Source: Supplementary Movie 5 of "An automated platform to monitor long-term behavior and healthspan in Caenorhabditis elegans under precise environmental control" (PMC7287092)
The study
The authors built HeALTH, an automated microfluidic system that houses worms singly, controls their temperature and food, and films them repeatedly through life. They use it to study behaviour and lifespan in different genotypes, food levels and temperatures.

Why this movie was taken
It is one of three example time-lapses (Movies 4-6, a different worm in each) of wild-type (N2) C. elegans at the highest food level tested, HB101 bacteria at OD600 10. The worm was at 20 °C and OD600 10 until Day 1 adult, then at 25 °C and OD600 10 from Day 2. Single panel: one circular chamber, 1.5 mm in diameter, perfused with bacteria, under red LED ring light with a monochrome camera; no fluorescent marker. Short clips (recorded as 10 s at 14 fps, twice an hour) from successive ages are joined and shown at twice speed, so time jumps between clips. The printed label gives the age, starting at L4. No scale bar is stated.

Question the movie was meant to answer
How do the posture, movement and appearance of a single worm compare across ages in the chamber at this food level?

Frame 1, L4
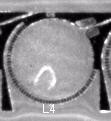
The animal is a single wild-type *C. elegans* hermaphrodite, living in liquid and fed by a flowing suspension of HB101 bacteria. It moves by bending: cholinergic motor neurons contract body-wall muscle on one side while GABAergic neurons relax the opposite side, and pressurised body fluid and the elastic cuticle turn those contractions into travelling dorsoventral waves. The pharynx pumps in bacteria, and the intestine digests them and stores fat, fuelling growth and, in adulthood, egg production. In other studies, muscle, neuromuscular signalling and the gut all deteriorate with age, and warmth speeds this decline. By following one well-fed worm, with a move to 25 °C from Day 2 of adulthood, the movie asks how that decline appears in its posture, movement and body.

At L4, the last larval stage, the worm is slender and smooth in outline, its unlabelled tissues scattering light brightly against the medium. Scaled to the chamber, it is roughly 0.8–0.9 mm long, plausible for late L4. It holds a deep, one-sided bend near mid-body, with its two ends brought toward each other, so its muscles can bend it strongly. That could be part of a swimming stroke, a turn or a resting curl; one frame cannot show which. No eggs or progeny are discernible, as expected before adulthood.

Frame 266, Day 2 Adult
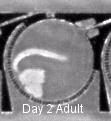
The worm has matured into a reproductive-age adult and now swims hard. By chamber scale it lengthens from about 0.85 mm at L4 to 1.15 mm on Day 1 and 1.25 mm on Day 2, and its apparent width rises by roughly a third. In other studies, young adults keep growing, mostly by enlarging existing cells and the gonad while the cuticle expands.

At L4 the worm opens and closes its curl over seconds and keeps the same mid-body bend. In other studies, larvae around this stage switch between active and quiet states, apart from the quiescence before a moult (PMC3699835); either could apply. On Day 1 the body changes shape in nearly every 0.3 s, often reversing its bend, so motor neurons are alternating dorsal and ventral contraction about once a second or faster. Late in that recording the worm curls into a tight coil, probably a sharp turn. The first Day 2 postures also alternate quickly, so 25 °C has not stopped swimming.

A dense mass, absent at L4, lies at the chamber edge on Day 1 and has roughly doubled in area by Day 2. Its timing fits accumulating eggs, since self-fertile hermaphrodites lay heavily at these ages, but individual eggs are unresolved and clumped HB101 remains possible.

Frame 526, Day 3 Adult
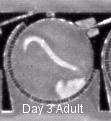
The worm still swims vigorously through Day 2 and Day 3, so nerve and muscle drive stays effective at 25 °C. The body changes shape in essentially every 0.3 s of both recordings, about a stroke each second or faster; the true rate may be higher than the sampling can resolve. On Day 3 one deep bend starts at the slender upper end and travels to the other end in roughly 3 s, while shallower, faster waves run before and after it. That sequence reorients the animal, as a sharp turn would, and shows that a contraction wave can still cross the whole body. Length is about 1.25–1.3 mm on both days, so growth is slowing.

The mass is a loose, sticky aggregate: as the worm lashes through it on Day 2, it shifts and a piece about 0.25 mm long, several egg-lengths, breaks away. By Day 3 the remainder rests at the opposite lower edge and is smaller by about a third. That weakens the earlier idea of simple egg accumulation. Eggs may have hatched and larvae been flushed out, or clumped HB101 may have broken up and washed away; neither is visible.

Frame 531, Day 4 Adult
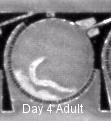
The worm has gone from continuous swimming to stillness between the Day 3 and Day 4 recordings. To the end of the Day 3 clip it bends in every 0.3 s; in the first Day 4 frames it holds one deep bend and a shallower opposite bend farther along, with no visible change. The held curves do not show active bending: residual muscle tone or passive mechanics could keep them. The switch itself fell in the unfilmed gap, so a quiet fed state, early decline or stress at 25 °C all remain possible.

Growth in length has levelled off. The animal measures about 1.3 mm on both days and its girth is essentially unchanged, within a few per cent. Mottling along the trunk is easier to see now that the body is still and fits uneven internal tissue, though no organ or egg is resolved.

The aggregate now lies as a long band along the lower chamber edge, with an area similar to Day 3. It has been rearranged rather than steadily lost, probably by flow and the worm's own movements. Its makeup, eggs or clumped HB101, remains unresolved.

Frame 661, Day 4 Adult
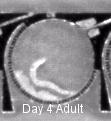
The worm is in a behavioural pause: through the whole Day 4 recording, about ten seconds, it holds the same deep bend and shallower opposite bend, and no wave travels along its body. Only slight shifts appear, mainly at the end nearest the chamber edge, and flow alone could cause them. The motor circuit is therefore not driving alternating dorsal and ventral contractions, whereas a day earlier it did so without a break.

In other studies, well-fed worms become quiescent through satiety signals (PMC8319666), and worms in liquid alternate swimming bouts with quiescence (PMC2834598). Another worm in this series at the same food level lay equally still on Days 1 and 3 and swam hard on Days 2 and 4, so stillness at this age need not mean decline. Stress at 25 °C or early decline cannot be excluded here, and the clip does not show whether the pharynx is pumping. The kept curves may reflect residual muscle tone or passive body mechanics.

The neighbouring aggregate barely changes, consistent with an unstirred chamber.

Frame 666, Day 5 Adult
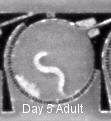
The worm has left its Day 4 resting posture, so that pause was probably a reversible quiet state rather than paralysis. By Day 5 its body has shifted away from the chamber edge and forms a fuller S, with both opposite bends deeper than before. Tightening both bends probably took renewed dorsal and ventral muscle contraction, since flow alone would be more likely to drag or straighten a limp body. One frame cannot show whether a wave is travelling now, or how fast.

Length stays near 1.3 mm and width looks similar, so growth has plateaued without visible shrinkage or wasting. The finely tapered end near the edge is probably the tail, the blunter one the head.

The aggregate has lost about two-fifths of its area, including the lobe beside the resting worm. In other studies, self-fertile egg laying is largely over by about this age at 25 °C, so reduced supply plus flushing could explain this, as could breakup of clumped HB101.

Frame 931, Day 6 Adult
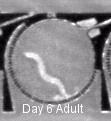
The worm's motor system still sends a slow wave along the body on Day 6 after a nearly still Day 5. Through the Day 5 recording the S is held, with only a slow drift in which the free end opens a little and the tapered end straightens toward the chamber edge. On Day 6 the tapered end swings down in the first half second, and one broad, L-shaped bend is then held for about 3 s. The blunt, probably head, end next curls to the opposite side, and over about 3 s the main bend shifts toward the tapered end, leaving an S that is then held. Motor neurons probably contract successive muscle segments from head to tail, as in forward movement, yet the tapered end hardly moves, so little thrust results.

The recording is continuous enough to exclude hidden swimming strokes. Bends are gentler than in the Day 5 S, and the cycle is several times slower than the strokes seen on Days 1–3. Early neuromuscular decline at 25 °C, a slow crawl-like gait or a fed quiet spell could each explain that. The body shows no obvious wasting, and its length cannot be judged closely because one end meets the aggregate.

Most of the aggregate has gone, leaving a small remnant at the tapered end. Flushing with little replenishment fits either dwindling egg output or dispersed HB101.

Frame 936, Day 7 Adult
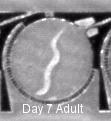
The worm has moved to a new place and turned roughly a right angle or more by Day 7, with its tapered, probably tail, end now near the opposite chamber edge. Flow could have helped, but it still patterns its body into several alternating bends, which argues against a limp animal. Renewed dorsal and ventral muscle contraction probably set this posture, although the move fell between clips and was not seen.

Within the Day 7 clip the wave barely shifts over a few frames, so the worm is not thrashing at that moment. In other studies, swimming is faster, with longer waves and lower curvature than crawling, and added mechanical load shifts swimming toward shorter, slower waves (PMC4277086). The authors describe worms in this device changing to a crawl-like gait as the growing body becomes confined, so these short bends may be load-driven rather than aged. A quiet spell or early decline remains possible.

Its full length is visible again, about 1.3–1.4 mm, with no shrinkage or obvious wasting. The aggregate has dwindled further to a sliver, so little is replacing what washes out, whether eggs or HB101.

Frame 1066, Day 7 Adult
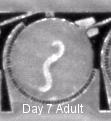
The motor circuit is active but slow: the worm sends bends along its body toward the tapered end that swept into a hook. An existing bend moves closer to that tip and tightens while the small opposite curve ahead of it disappears; the bends behind deepen more gradually. Coordinated contraction of opposing muscles probably drives this, since passive flow would not readily produce such a progression. Yet the animal makes little overall progress, so the wave yields little thrust.

The hook forms first and is then largely kept. If this is one ten-second recording, the cycle is far slower than the one to two strokes per second of young swimmers in other studies. Early neuromuscular ageing at 25 °C could explain that, as could a quiet, well-fed state.

The earlier tail assignment is now less secure: the opposite end also seems to trail a faint, thin tip, possibly out of focus, so whether this wave is forward or backward remains open. The body shows no obvious wasting.

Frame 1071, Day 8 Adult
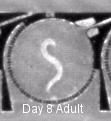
The worm can still recruit opposite muscle groups along its body on Day 8, but it remains slow when sampled. Its S is now roughly the mirror image of the Day 7 posture, with the upper hook curling the other way. Turning in place cannot mirror an S, so dorsal and ventral contraction probably swapped sides along the body, unless the animal rolled onto its other flank; the switch fell between clips. Within Day 8 it keeps the hook while the lower, tapered end swings about 0.1 mm inward, which a weak bend or flow could produce.

Two main bends replace the three or so of Day 7, a longer wave closer to swimming, though neither gait nor decline follows from so few postures. The lower end's long taper suggests it is the tail, which further weakens the Day 7 assignment of the hooked end.

Length stays near 1.3 mm without obvious wasting. The aggregate's sliver persists, so loss and supply are both low.

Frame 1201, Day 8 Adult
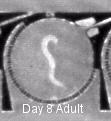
The worm's motor drive is now regional and slow: one half of the body bends while the other holds. The tapered end swings across the midline and curls to the opposite side, quickly at first, then holds the curl and partly opens it. The new bend appears near the tip and ends up farther along the body, as the mid-body bend flattens. Reversal of a curve with inward spread points to local muscle contraction passing to neighbouring segments, more than flow alone. The opposite hook hardly changes and the animal makes almost no headway, so the wave fades before it can give thrust.

In other studies, ageing worms lose coordinated whole-body movement before local head or tail movements, so this could be early decline at 25 °C; a satiety-like quiet state remains possible.

This weakens the last note's tail assignment: forward waves start at the head, so the tapered end is the head if this is forward movement, or the tail if it is a reversal.

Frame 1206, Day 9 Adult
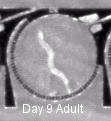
The worm has released the upper hook it held through the Day 8 frames, so that hook was a reversible state of muscle activity rather than a fixed contracture. By Day 9 a chain of three or four shallow, alternating bends spans the body, and the ends have moved from about two-thirds to over nine-tenths of a body length apart. Local motor circuits probably reset dorsal and ventral tone along the trunk, although relaxation and flow could account for some of the straightening. The mid-body stays near the same place in the chamber, so the worm made little net move between the samples.

Shallow, short bends fit a crawl-like gait, a quiet spell or weaker muscle drive at 25 °C; one frame cannot separate these or show whether the worm is moving.

Length remains about 1.3 mm without obvious wasting. The lower end now narrows to a whip-like tip opposite a blunter end, again favouring it as the tail, which would make the Day 8 wave a reversal.

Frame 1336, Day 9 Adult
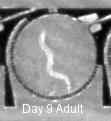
The worm's motor system is still active on Day 9, but in a small, slow way that barely moves the animal. The blunt end swings its tip to the other side, the bend in the rear half sharpens, and the tapered end flares outward and then hooks back toward the body axis. The trunk bends end about 0.05–0.1 mm nearer the tapered tip, then drift partly back. The tip hook moves the other way, spreading inward from the tip as it opens. Motor neurons are probably adjusting dorsal and ventral tone in both halves: a weak, incomplete wave runs toward the likely tail in the trunk, while the end itself bends on its own. Relaxation could account for the later opening.

These changes form one continuous sequence. Blunt-end and rear-bend changes and formation of the hook take about 3 s, and the hook opens over the next few seconds, far slower than a young swimming stroke.

The Day 8 split, with one half holding, is less evident now because both ends move, which argues against a fixed loss of control in one region. Weak drive at 25 °C, confinement that favours slow crawling, or a well-fed quiet state remain possible. Length and girth show no visible wasting.

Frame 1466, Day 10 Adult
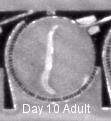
The worm makes one fast stroke early in the Day 10 recording and then settles to slow movement at one end. Within about 0.3 s its upper half flips from one side to the other and the mid-trunk shifts across, while the lower end stays in place. This is the largest and quickest change since Day 3, so motor neurons and muscle can still act fast at 25 °C. Afterwards the slender upper tip swings to the opposite side over about 2 s, straightens, then slowly bends that way again. Local motor neurons probably drive this, since flow alone would be less likely to move one tip back and forth. The trunk flattens and stays nearly straight and the lower hook barely changes, so no propulsive wave crosses the body after the first stroke.

In other studies, late-ageing worms keep head or tail movements after losing whole-body locomotion. The early stroke argues against a fixed loss of that kind here; sparse drive with age or a quiet feeding state both fit.

The finer end now lies at the top, so either the worm turned around unseen or taper is an unreliable tail marker, leaving head versus tail open. Length remains about 1.3–1.4 mm without obvious wasting, and the sliver of aggregate has shifted along the edge.

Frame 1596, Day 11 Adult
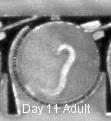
The worm produces a slow, coordinated movement along much of its body on Day 11, so its motor circuit can still pass a bend from one region to another. After a small swing of the upper tip in the first second, it holds one angular mid-body bend and a short lower hook almost still for about 5 s. The upper part then leans and curls into a deep hook over the last 3–4 s: the mid-body bend ends up roughly half as far from the upper tip, while the lower bend moves from near its tip into the trunk. Motor neurons are probably shifting dorsal and ventral contraction in sequence, giving a wave that runs upward while the body advances lower end first. That direction fits forward movement, with the finely tapered upper end as the tail.

Together with the fast Day 10 stroke, this suggests that activity is intermittent rather than lost in most of the body. The change is gradual and unbroken, so it is a truly slow bend rather than an unseen stroke; slow drive at 25 °C or confinement in the chamber could both contribute.

The suspension is brighter on one side of the worm than the other, with a border along its body, so the animal probably divides the bacterial flow. Length is still about 1.4 mm, without obvious wasting.

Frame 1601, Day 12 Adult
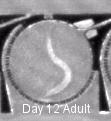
The worm has released the deep upper hook formed on Day 11, so that hook, like the earlier ones, was a reversible muscle state rather than a contracture. On Day 12 it holds an open S: the upper third curves gently one way and the lower half makes a broader opposite bend. Motor neurons probably set dorsal and ventral tone in these two regions, though relaxation could explain some of the opening. The worm's mid-body stays near the same part of the chamber, so there is little net displacement between samples; a single Day 12 posture cannot show whether a wave is travelling or how fast.

Two long, shallow bends suit a pause, a slow stroke or weaker drive at 25 °C. Length is still about 1.4 mm with no clear thinning, so wasting is not evident. The small aggregate has shifted along the edge to beside the lower tip without obvious growth, which probably reflects flow or stirring by the worm and gives no sign of substantial new accumulation.

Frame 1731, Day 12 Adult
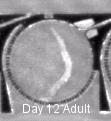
The worm is not resting on Day 12. Its motor circuit sends a slow bend inward from the slender upper tip, but that activity hardly propels the body. The tip turns into a small hook, and over several seconds the bend moves from about 0.1 to 0.2 mm behind it while the opposite curve in the upper trunk flattens. The hook then opens and the upper end swings out straight within about 2 s, the quickest movement of the recording. Motor neurons probably drive contraction that spreads to neighbouring muscle segments; relaxation and flow may help the later straightening. The large mid-body bend persists and becomes shallower while the lower end shifts little, so no full wave crosses the body.

This fits reduced whole-body drive with age at 25 °C, but also local exploratory bending or a quiet fed state. No swimming strokes interrupt the sequence.

The inward spread weakens the Day 11 assignment of the upper end as the tail: it is the head if this is a forward wave, the tail if a reversal. No obvious wasting is visible.

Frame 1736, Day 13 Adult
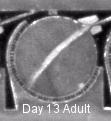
The worm's alternating dorsal and ventral bends have largely disappeared by Day 13, leaving one very shallow curve spanning the chamber, with one end at the side opening. Late on Day 12 it only adjusts its upper end slightly and keeps the broad mid-body bend; the straightening falls between clips. The Day 13 posture does not visibly change in the brief stretch shown.

A nearly straight body suggests balanced or low tone in opposing muscles. Weak tone would let flow align the animal, as would be expected of a limp body, so neuromuscular decline at 25 °C is plausible. However, the worm may instead have explored or pushed into the opening and be held there, or be resting. So short a still view cannot show paralysis or death.

Length is about 1.4–1.5 mm, though the opening obscures one end; straightening and relaxation could account for any small increase. The trunk shows no obvious wasting. The remaining aggregate is a compact clump elsewhere along the edge, probably moved by flow or the worm.

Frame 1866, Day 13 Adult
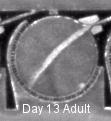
The worm shows no motor activity through this longer Day 13 stretch, probably most of one ten-second recording. No wave crosses the trunk, and neither the shallow curve nor the visible free tip shifts relative to the chamber. On Days 10 and 12, by contrast, one end kept bending while the trunk was quiet, so even that local activity is absent here, though movement of the end in the opening would be hidden.

This makes a simple gap between slow strokes less likely. Advanced neuromuscular decline at 25 °C fits, and so does death, but the fully still Day 4 pause was later reversed, so quiescence remains possible. Flow does not visibly sway the body either, perhaps because the opening anchors one end. Pharyngeal pumping is unresolved, so only later movement could show that the worm is alive. Length and girth are unchanged.

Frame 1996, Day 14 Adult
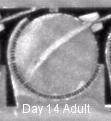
The worm stays motionless through this Day 14 stretch, probably most of one ten-second recording, and keeps almost the same shallow curve as on Day 13 with one end still at the side opening. Two such still samples on successive days make a brief quiet spell less likely and favour severe neuromuscular decline or death at 25 °C.

Between clips the trunk moved sideways by roughly 0.1 mm relative to the chamber and the free end shifted slightly toward the edge. Residual muscle contraction could have done this, so the worm may have been alive on Day 13, but flow pushing a limp or dead body held at the opening would look the same. The free end narrows to a thin tip, suggesting the tail, which would put the head in the opening.

The trunk shows no clear collapse, though brighter surroundings lower its contrast and make small thinning hard to judge. The broad haze beside it could be lighting or settled bacteria.

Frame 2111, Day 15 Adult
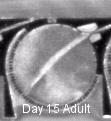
The worm remains motionless on Day 15, the third successive day on which its sampled clip shows no motor activity. No bend travels along the trunk, the free tip does not sweep, and one end still lies at the side opening. The authors describe these recordings as running until death, so the worm has probably died or is close to it; near-complete neuromuscular failure with a weakly pumping pharynx would look the same, so the time of death is not shown.

Between days the mid-body shifted only about 0.05 mm toward the chamber centre, slightly flattening the curve. Loss of muscle tone or flow on a body held at the opening could do this, so it is not good evidence of life.

A bright, cloudy patch fans from the trunk to the lower edge and stays put through the clip. Its border follows nearly the same line as a fainter one already present on Day 13, and similar one-sided haze lay beside the moving worm on Day 11. Haze also bordered another worm in this series and had cleared a day later. HB101 held or settled where the body divides the flow is therefore the likeliest explanation. Material leaking from a decaying body is not needed to explain it, and the trunk shows no clear thinning or breakdown.

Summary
A *C. elegans* moves when motor neurons contract dorsal and ventral body-wall muscle in alternation, against a pressurised body, while bacteria fuel growth and reproduction. The worm grew from about 0.85 mm at L4 to 1.25–1.3 mm by Days 2–3, then kept its length and girth. On Days 1–3 it swam without a break, bending about once a second or faster. Swimming had stopped by Day 4, when a whole ten-second recording showed a complete pause, and it never returned in the sampled clips. On Days 5–12 the worm instead held bends or moved them slowly, over seconds: a head-to-tail wave on Day 6, slow waves or end movements on Days 7–9 and 12, one fast stroke on Day 10 and a wave along much of the body on Day 11. From Day 13 to Day 15 it lay nearly straight, with one end at the side opening, and showed no movement within clips. Death is likely, since the authors describe the recordings as ending at death, but its time is not shown. An aggregate of eggs or HB101 appeared by Day 1 and had mostly gone by Day 6.

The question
The movie answers well for movement: continuous swimming (Days 1–3), then a sharp drop to pauses and slow bending (Days 4–12), then none (Days 13–15). Posture does not fade evenly. Swimming bends are moderate, held bends are as deep or deeper on Days 5, 7 and 8, they become shallow on Day 10, and the body is nearly straight from Day 13. In appearance, the worm enlarges early and shows no obvious wasting by Day 15, though internal tissues are unresolved. The drop after Day 3 need not be ageing alone. The authors attribute a crawl-like gait in this device to confinement of the growing worm, and fed quiescence is also possible. One short clip a day in one worm, with no comparison within it at another food level or temperature, cannot separate these.

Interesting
1. Swimming ended between Day 3 and Day 4, well before the worm became motionless. Another worm at this food level was fully still on Days 1 and 3 but swam on Days 2, 4 and 5, so a still clip in early adulthood can be reversible. Quiescence, confinement and ageing may therefore overlap; confidence is moderate. A vibration or light stimulus would show whether swimming can be evoked, a deeper chamber would test confinement, and quiescence-defective mutants would test fed rest.

2. The aggregate roughly doubled from Day 1 to Day 2 and had largely gone by Day 6, resembling a reproductive schedule. Two other worms at this food level show a similar early mass, and so does one moved to a quarter of the bacterial density from Day 2, which argues mildly for eggs over clumped food. Confidence is low to moderate, because the mass in the low-food worm lasted much longer. Higher magnification, fluorescent bacteria, sterile worms and worm-free chambers would separate these.

3. The bright patch beside the still Day 15 body follows a border already faintly present on Day 13, and one-sided haze lay along the moving worm on Day 11. A body lying across the chamber probably divides the bacterial flow; confidence is moderate, and decay is not required. Labelled bacteria and flow tracers would test this, while pharyngeal-pumping imaging, a touch stimulus and death-associated autofluorescence would date death.

